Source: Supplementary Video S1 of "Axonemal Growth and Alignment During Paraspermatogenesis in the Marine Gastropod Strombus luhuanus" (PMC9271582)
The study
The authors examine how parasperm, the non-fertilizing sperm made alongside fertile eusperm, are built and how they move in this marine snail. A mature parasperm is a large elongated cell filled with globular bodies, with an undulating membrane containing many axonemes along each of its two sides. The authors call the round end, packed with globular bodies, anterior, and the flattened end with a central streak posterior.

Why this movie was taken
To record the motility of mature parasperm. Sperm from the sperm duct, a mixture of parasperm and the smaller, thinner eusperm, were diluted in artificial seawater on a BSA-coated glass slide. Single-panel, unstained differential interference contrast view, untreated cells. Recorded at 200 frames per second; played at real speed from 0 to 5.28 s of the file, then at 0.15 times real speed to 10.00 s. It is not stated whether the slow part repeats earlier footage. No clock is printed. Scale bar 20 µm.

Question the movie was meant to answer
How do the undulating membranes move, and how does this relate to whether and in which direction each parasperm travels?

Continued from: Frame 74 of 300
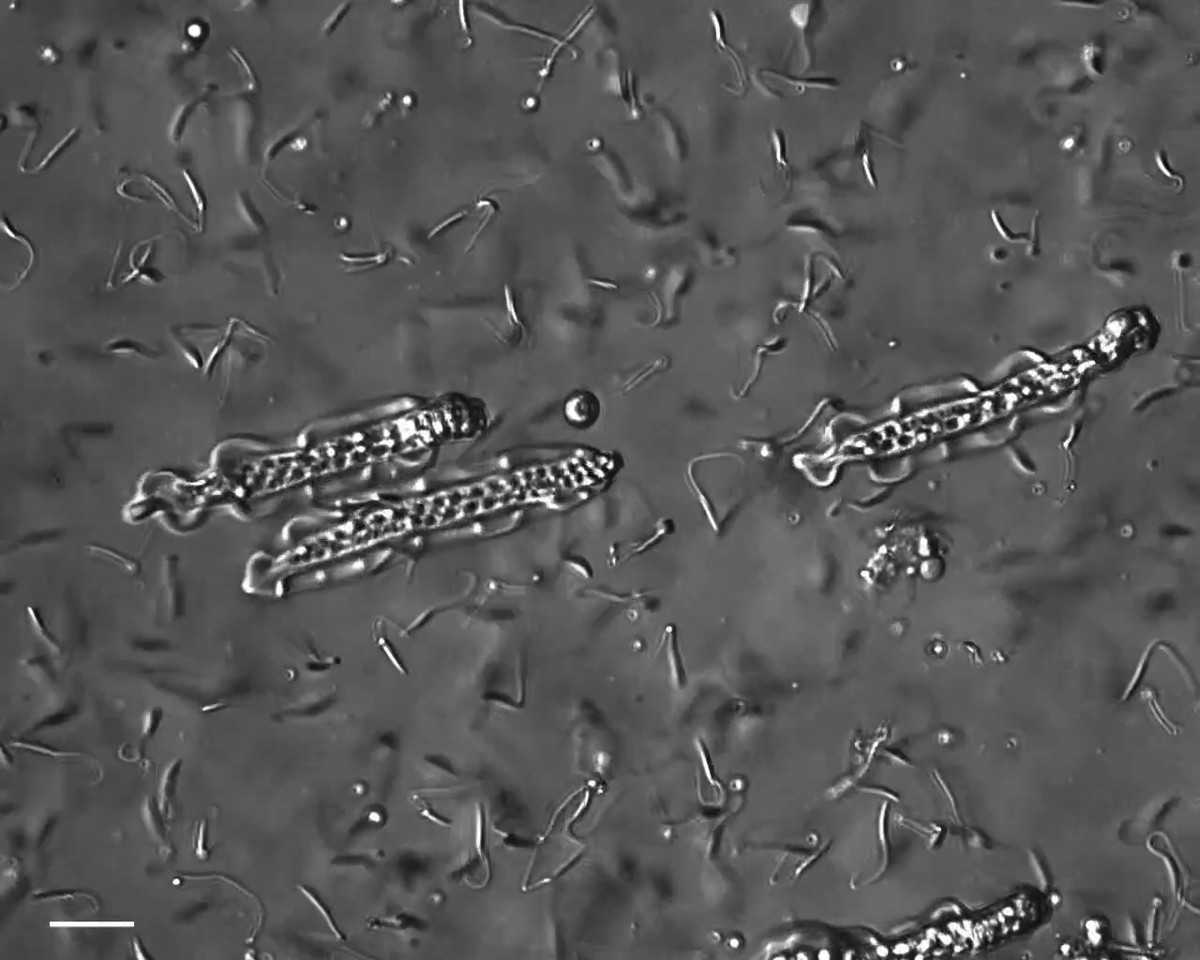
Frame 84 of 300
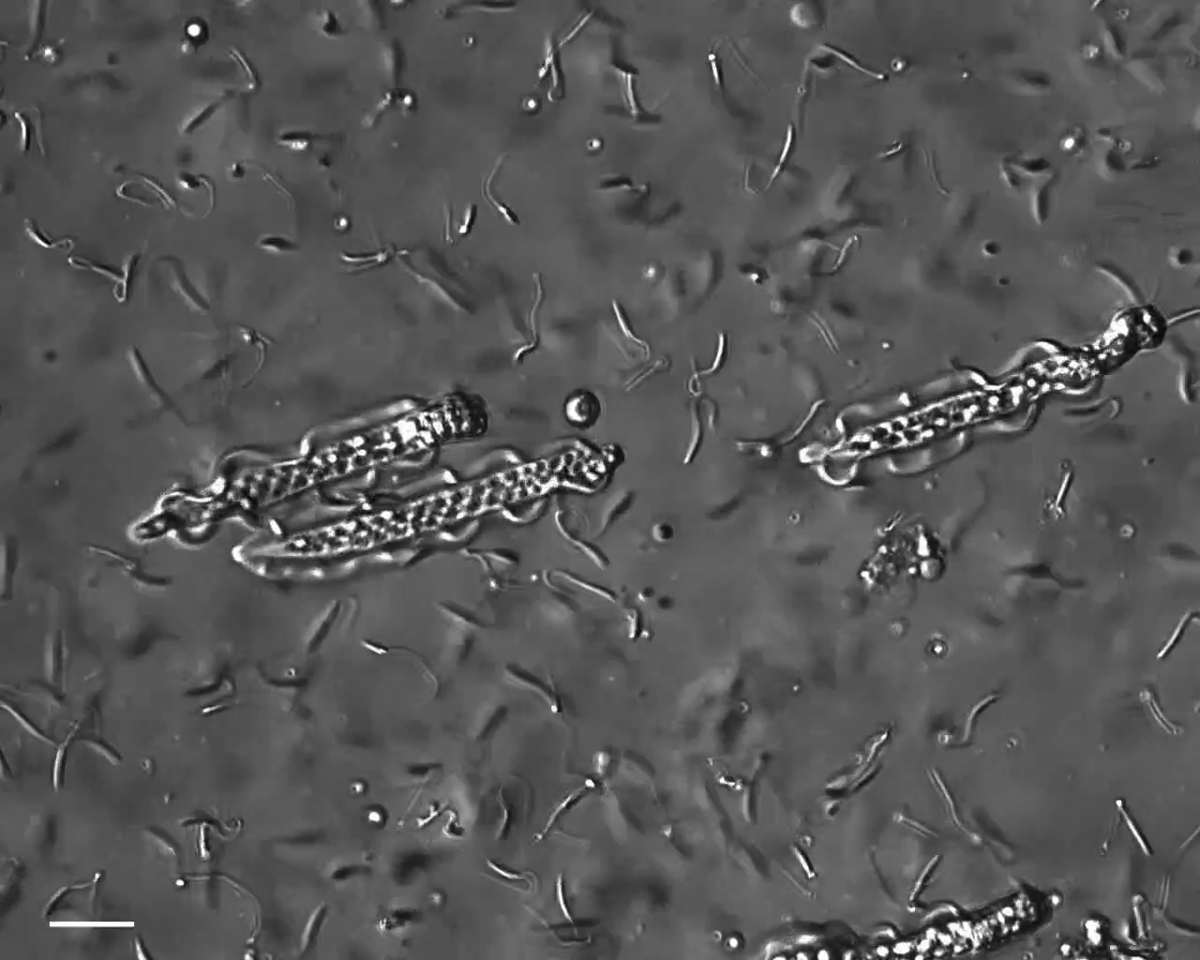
Waves on the stalled neighbour still run toward its posterior, and now plainly on both flanks. Along the flank facing the twisted cell, two folds, one near the middle and one near the tail, shift about 5 and 8 µm posteriorly in under 0.2 s, in small successive steps. On the opposite flank, folds that stand closer together move the same way at close to 50 µm/s. Its anterior still gains almost no ground, so attachment or hindrance by its neighbour remains the likelier cause of the stall.

The same cell's anterior third tilts toward the twisted cell and then partly realigns, while its terminal knob unfolds into a smooth, flattened taper. The granule-filled core is therefore flexible too, probably bent by membrane forces. The isolated parasperm also kinks just behind its anterior end, while folds keep running down its flanks toward the tail. Its front advances about 1–2 µm while its tail unfolds backward, so travel is hard to separate from shape change here. The twisted parasperm repeats its lobe-to-twist cycle in place.

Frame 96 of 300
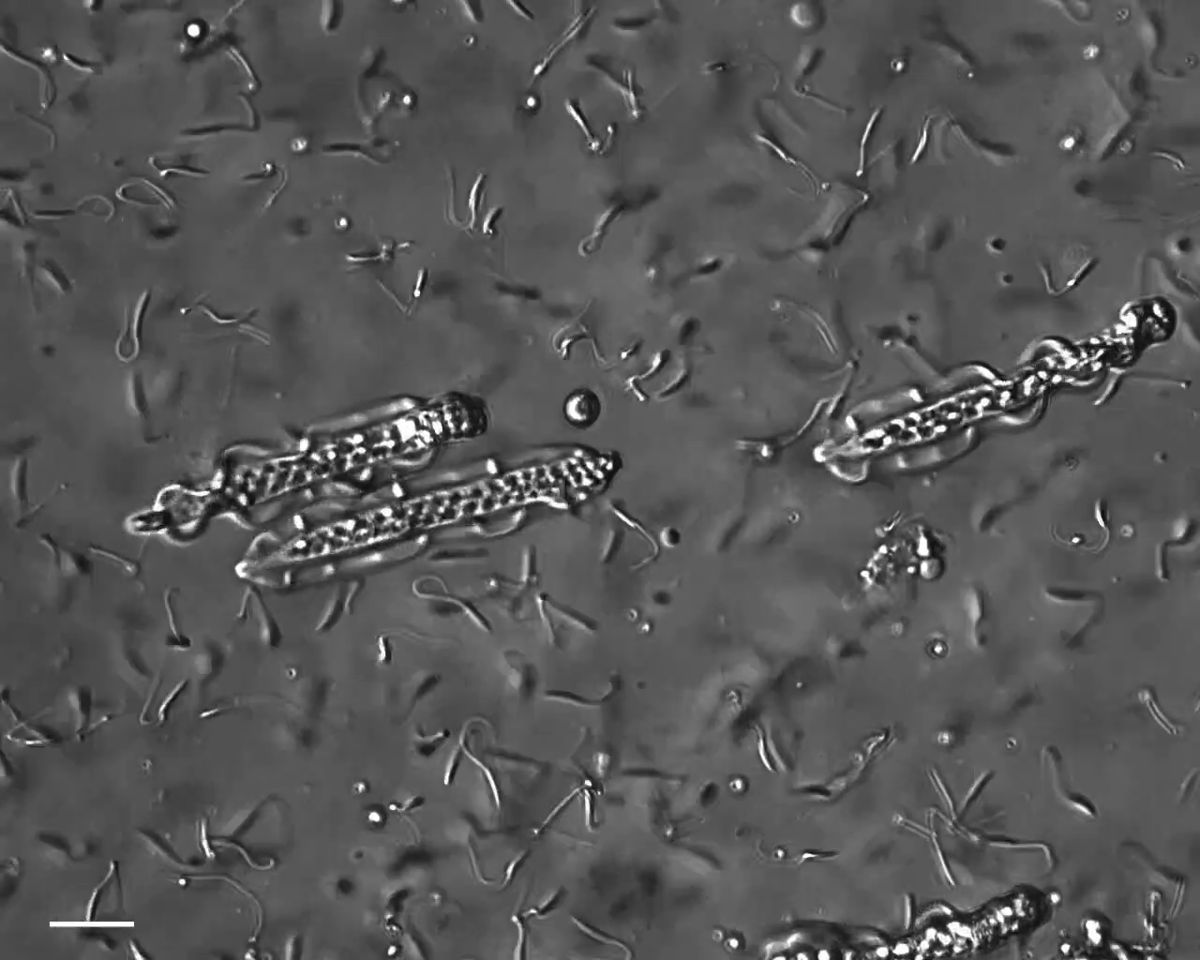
The isolated parasperm is still travelling: both ends advance about 3 µm anterior first in 0.4 s, close to its earlier pace. This settles the last note's doubt about shape change, since the whole cell has moved. Its waves run toward the posterior on both flanks at about 45 µm/s relative to the cell. The core just behind its anterior knob remains narrow and wavy, so bending there abolishes neither the waves nor net thrust.

The stalled neighbour keeps its membranes beating but gains no ground. Along the flank facing the twisted cell, fold crests stand about 23–25 µm apart, suggesting that axonemes within that membrane are coordinated into a regular wave. Those crests move posteriorly at about 30 µm/s, and the folds on the opposite flank follow the same direction faster. Its anterior straightens, while its tail passes from a blunt end to a point, so both ends still flex.

The twisted parasperm opens its posterior into a lobe over about 0.2 s, collapses it to a twist within about 0.1 s, then begins to reopen a gap. Its anterior stays fixed, so the rhythm continues without travel; attachment remains the likelier explanation, but is unproven.

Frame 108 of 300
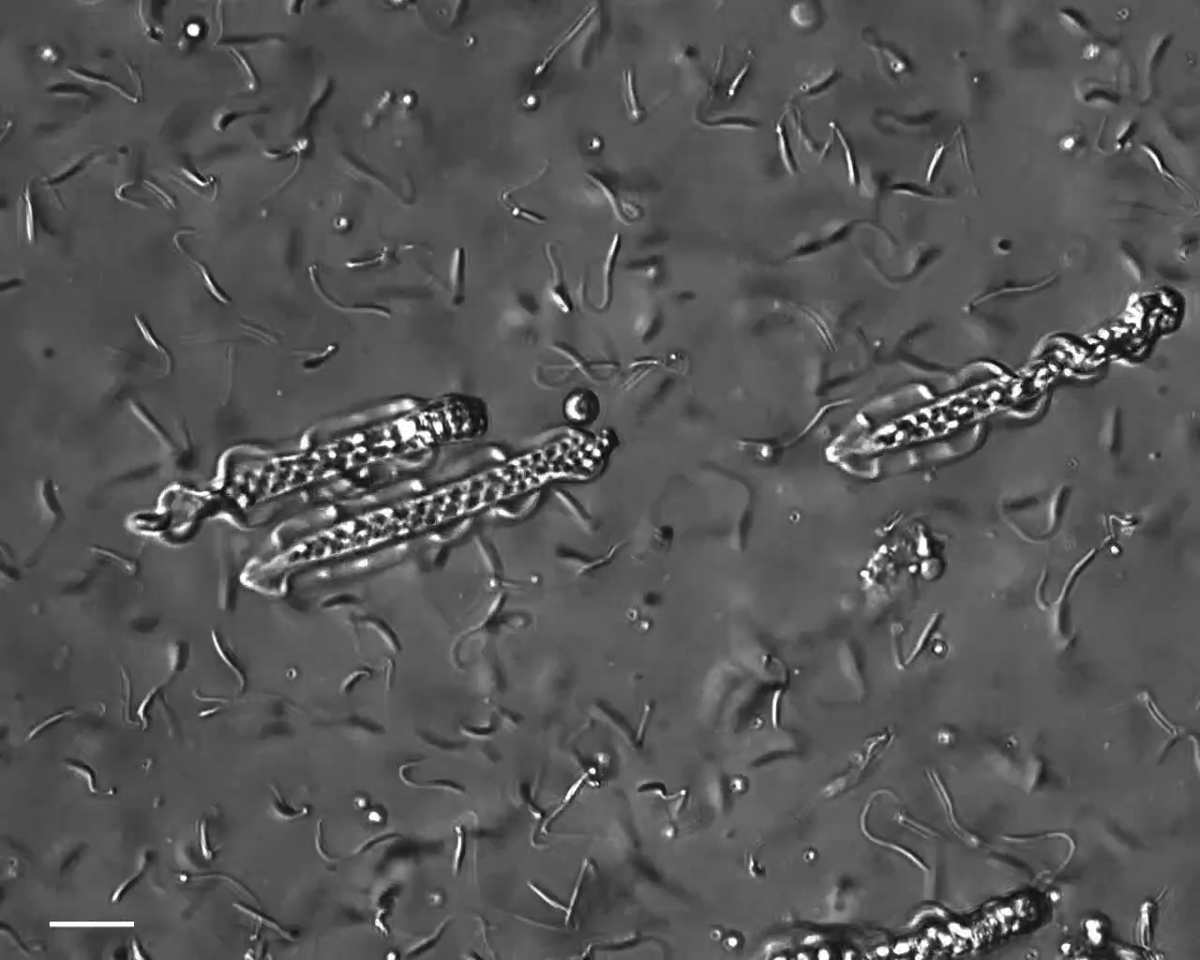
Waves again run toward the posterior of the stalled neighbour. Along the flank facing the twisted cell, three fold crests shift together in small steps, the middle one about 12 µm in 0.27 s, or half a fold spacing. Such coordinated movement supports a travelling membrane wave with a period of about 0.5–0.6 s. As a crest nears the posterior, the pointed tip becomes a hooked knob, so arriving waves probably deform that end. Its anterior swings about 4 µm toward the twisted cell but does not advance, which favours attachment or hindrance over absent wave drive.

The twisted parasperm's posterior opens into a lobe, then collapses to nearly its starting shape about 0.4 s after the last collapse. A new bend appears on its own outer membrane, about 30 µm ahead of the tip, as the lobe collapses. This suggests that each bend reaching the flexible end drives one cycle; the cycle is faster than the neighbour's wave, so the two cells are not beating in step. The isolated parasperm advances another 2–3 µm anterior first, its narrow front still wavy, while its folds run posteriorly on both flanks at about 45 µm/s relative to the cell.

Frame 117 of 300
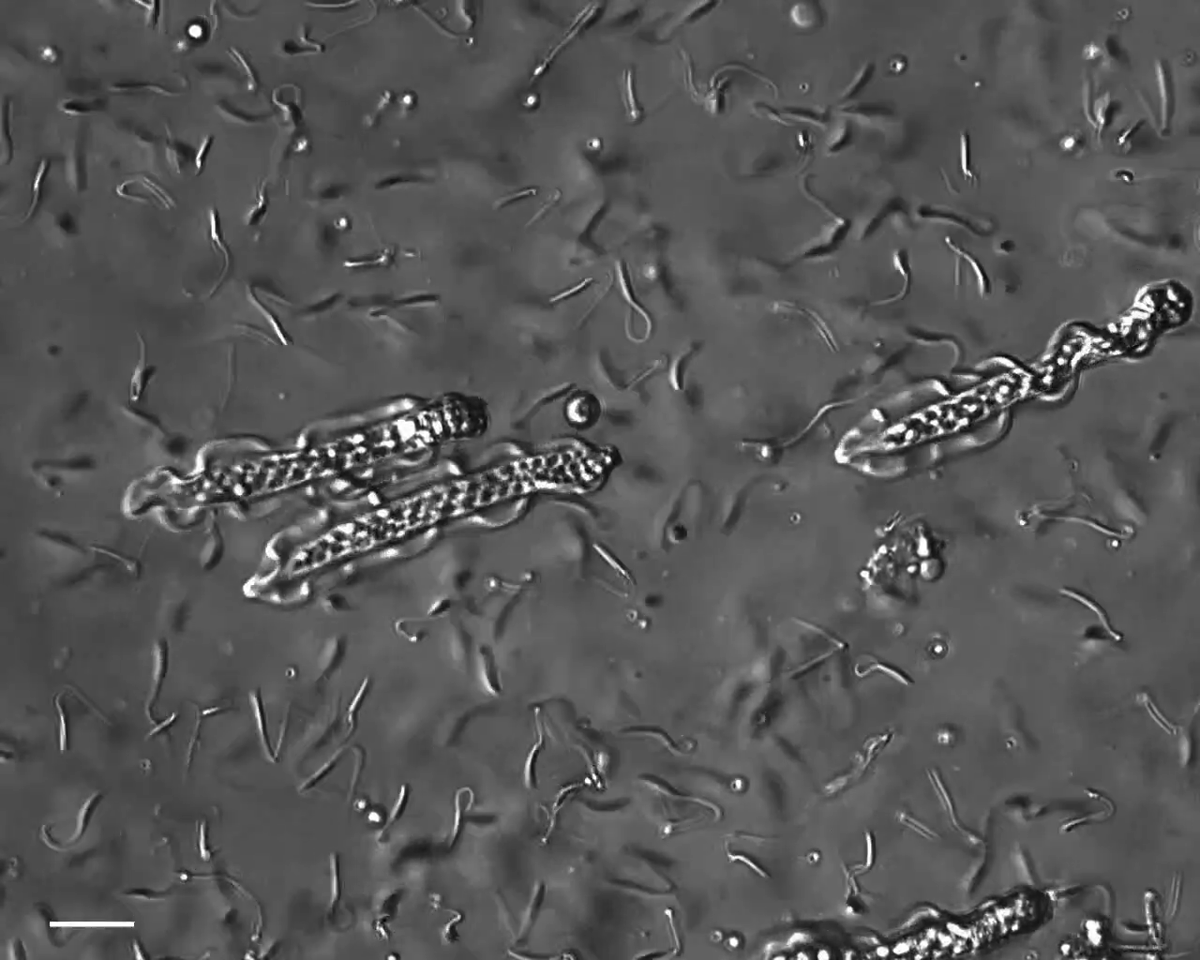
The stalled neighbour's wave train keeps running toward its posterior. On the flank facing the twisted cell, two successive fold crests move together by about 10–11 µm in 0.3 s, just under half a fold spacing, passing through intermediate positions. That gives a speed of 35–40 µm/s and a period nearer 0.6 s. As one crest nears the tail, the hooked knob reshapes into a narrower tip with the membrane bulging beside it, which again fits arriving waves bending this end. Its anterior swings about 3 µm back from the twisted cell, so it rocks without clear forward travel; attachment or hindrance remains the likelier explanation.

The twisted parasperm unrolls its posterior from a looped twist into a broad lobe within about 0.1 s, then holds it for roughly 0.2 s while its anterior stays fixed. The isolated parasperm gains another 2 µm, anterior first, even as its front bends more deeply. Its folds run toward the posterior on both flanks at about 45–50 µm/s relative to the cell, so its travel again goes with posterior waves.

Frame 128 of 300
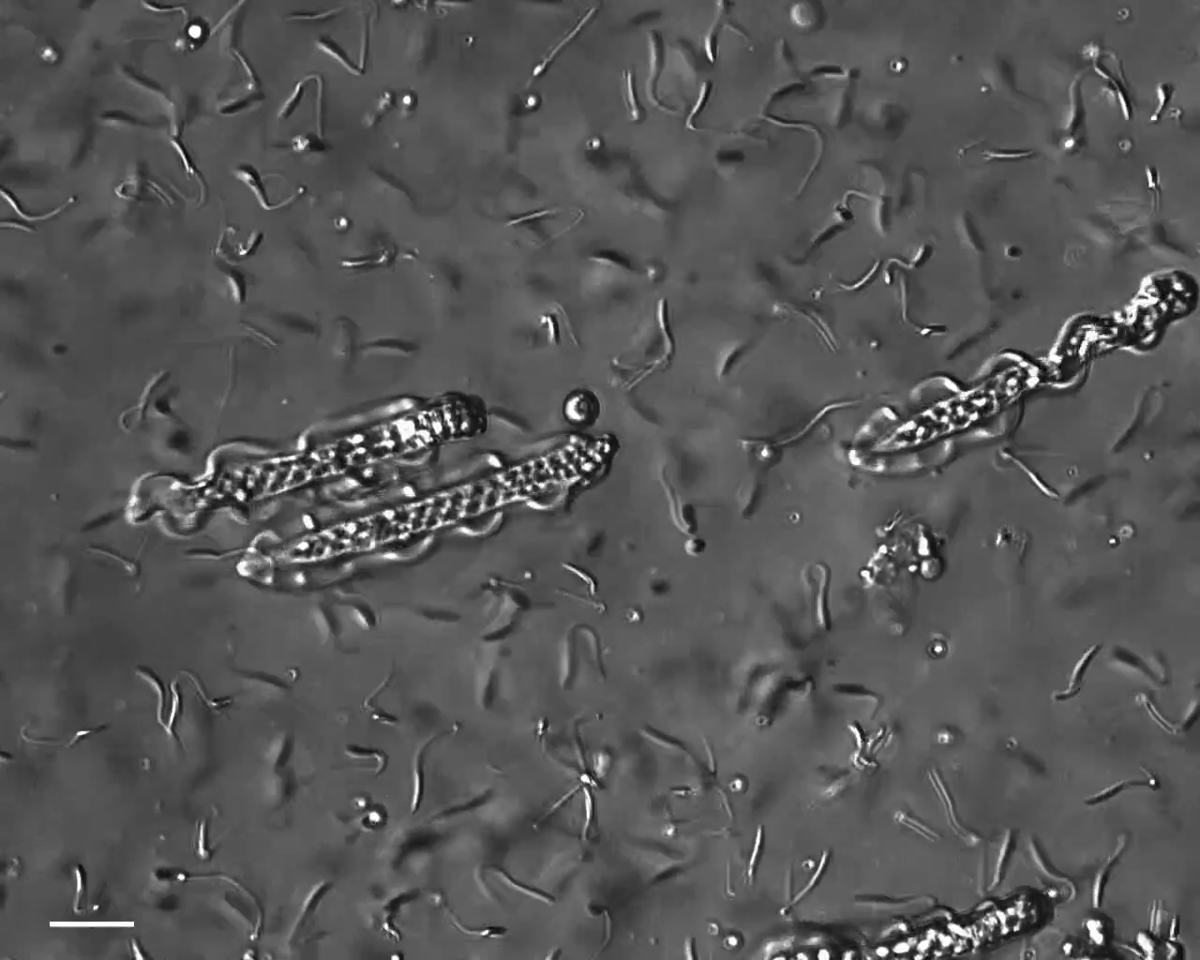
The stalled parasperm now swings its posterior end about 6 µm toward the twisted cell, mostly in the first 0.15–0.2 s, without clear forward travel. Its anterior also shifts about 3 µm sideways, while the middle moves little and the core straightens. Both ends are therefore free to move. If this cell is stuck, the contact is probably local, perhaps near mid-body, though crowding by its neighbour or a passing eusperm could contribute. On both flanks folds keep running toward the posterior, at about 40 µm/s beside the twisted cell and 55 µm/s on the side facing away, so both membranes drive in the same direction.

The twisted parasperm collapses its posterior lobe to a narrow twist in under 0.1 s and stays narrow longer than in some earlier cycles. It reopens by the end, 0.37 s after the start, around the same stationary anterior.

The isolated parasperm advances about 3 µm at both ends, anterior first, despite a sharp kink behind its front. Its folds still run posteriorly at about 45 µm/s relative to the cell, so thrust survives this bending.

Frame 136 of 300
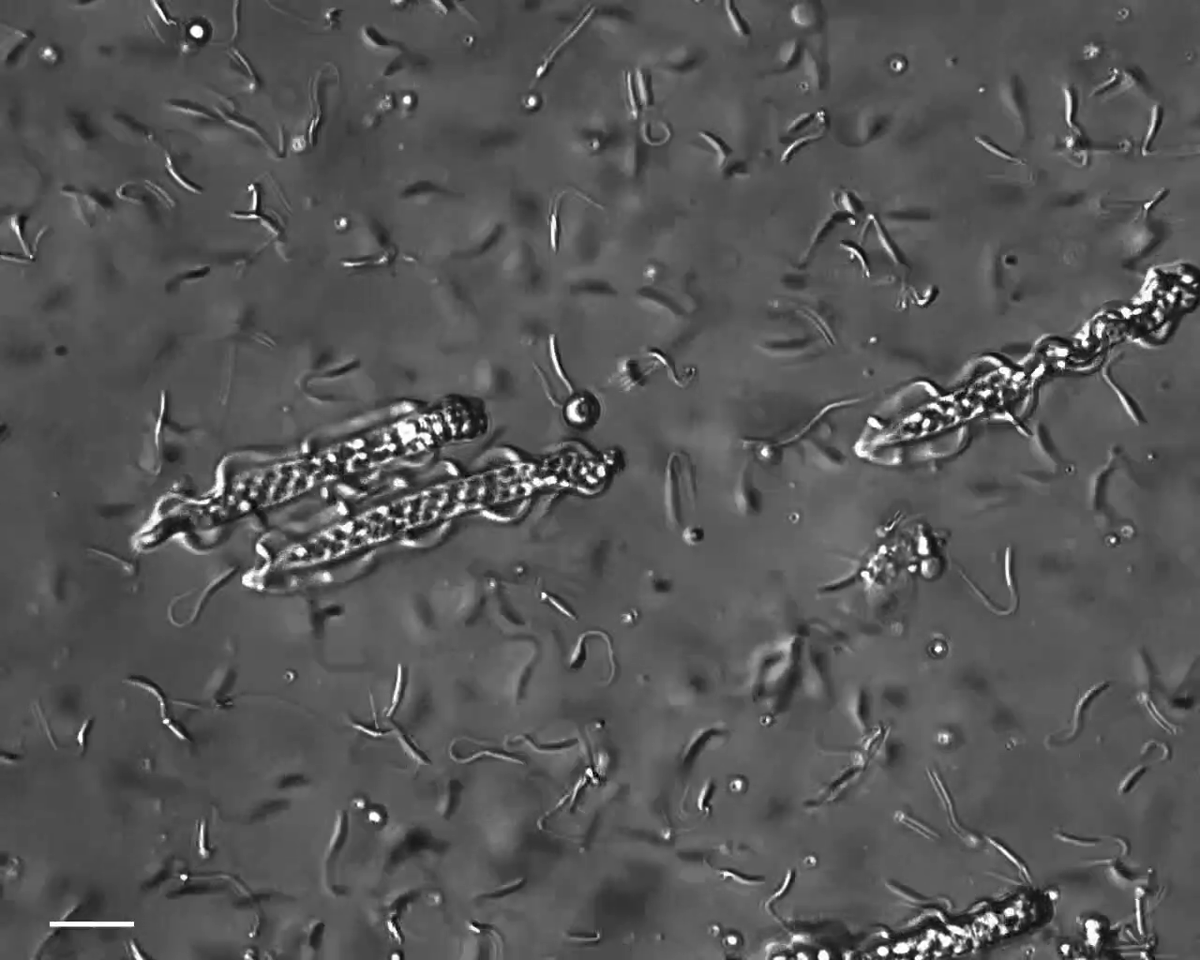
The stalled parasperm keeps sending bends toward its posterior and is also rocked, since both its ends now swing back about 3 µm away from the twisted cell while mid-body barely shifts. This reverses the last note's tail swing, so the cell is probably flexing about a local contact, although a eusperm beating against its tail could add force. On the flank facing the twisted cell, the rearmost fold moves about 10 µm posteriorly in 0.27 s. As it arrives, the smooth tail end becomes notched and hooked. The core also narrows and kinks behind the anterior, yet the cell gains little ground.

The twisted parasperm's lobe collapses within about 0.1 s and stays narrow, ending as a pointed tip around an unmoved anterior.

The isolated parasperm's tail follows anterior first by about 2 µm, near its earlier pace. Its front has reached the field edge, so only the tail now measures travel. Folds on both visible flanks still run toward the posterior, so its waves and travel remain matched.

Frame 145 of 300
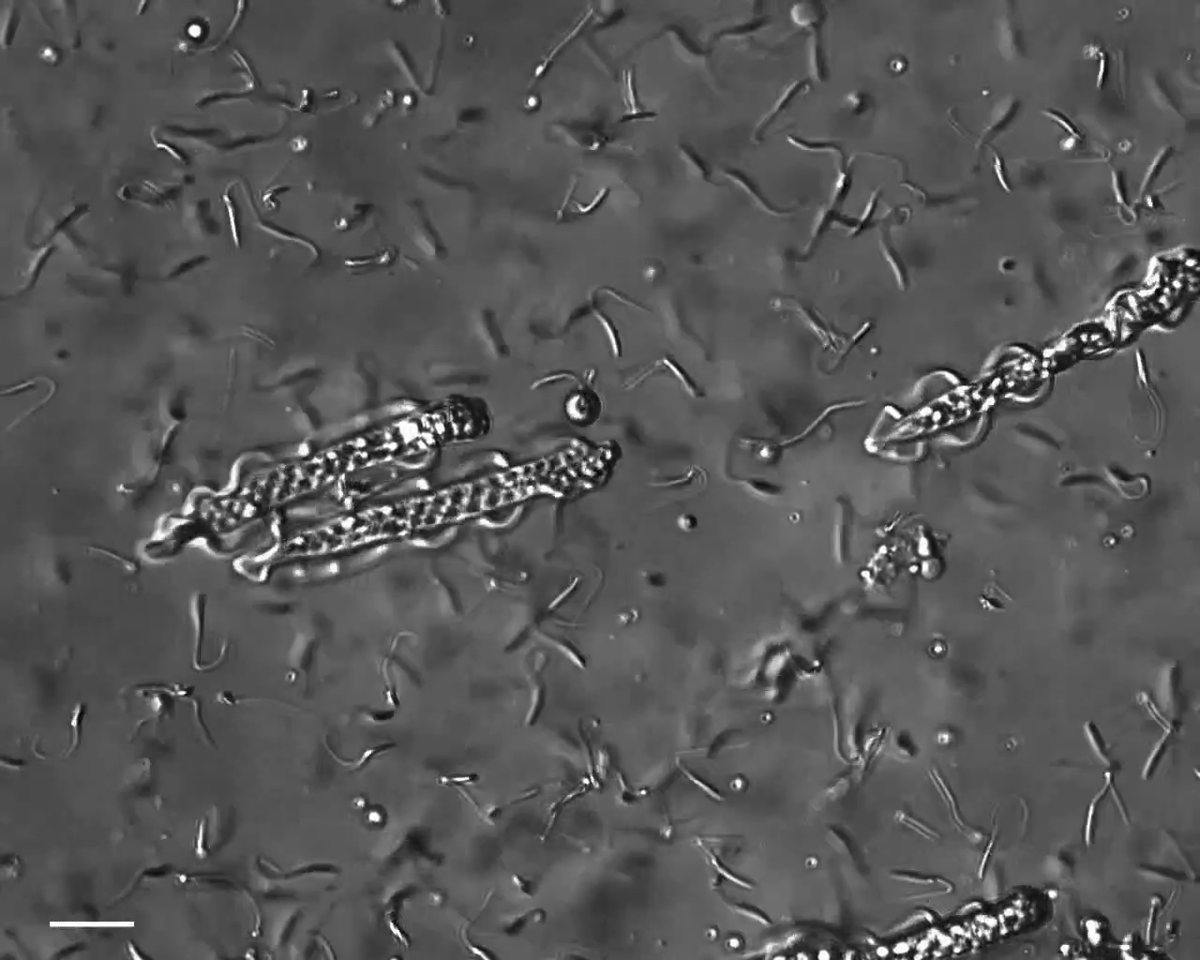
The twisted parasperm opens and closes its tail again without travelling. From a narrow twist, its flattened end opens into a lobe within about 0.1 s, stays open for roughly 0.15 s, then snaps back to a twist in under 0.1 s. This collapse comes about 0.43 s after the last one, the same rhythm as before, because the tail had already been narrow for a while. A new bend appears on its outer membrane as the lobe collapses. The granule-packed anterior stays put, so the membranes probably keep bending or rolling the flexible end while the cell remains held.

The stalled neighbour straightens the kink behind its anterior, confirming that core bending is reversible. Its tail goes from a notched end to a blunt knob and swings about 3 µm back toward the twisted cell, again with no clear forward gain. This second reversal strengthens rocking over drift. Its folds keep running posteriorly on both flanks, at roughly 35–50 µm/s.

The isolated parasperm's tail advances about 3 µm anterior first, part of which may be reshaping of the tip. Rounded folds now bulge roughly opposite each other on its two flanks and move posteriorly together, so the membranes may be coordinated across the cell.

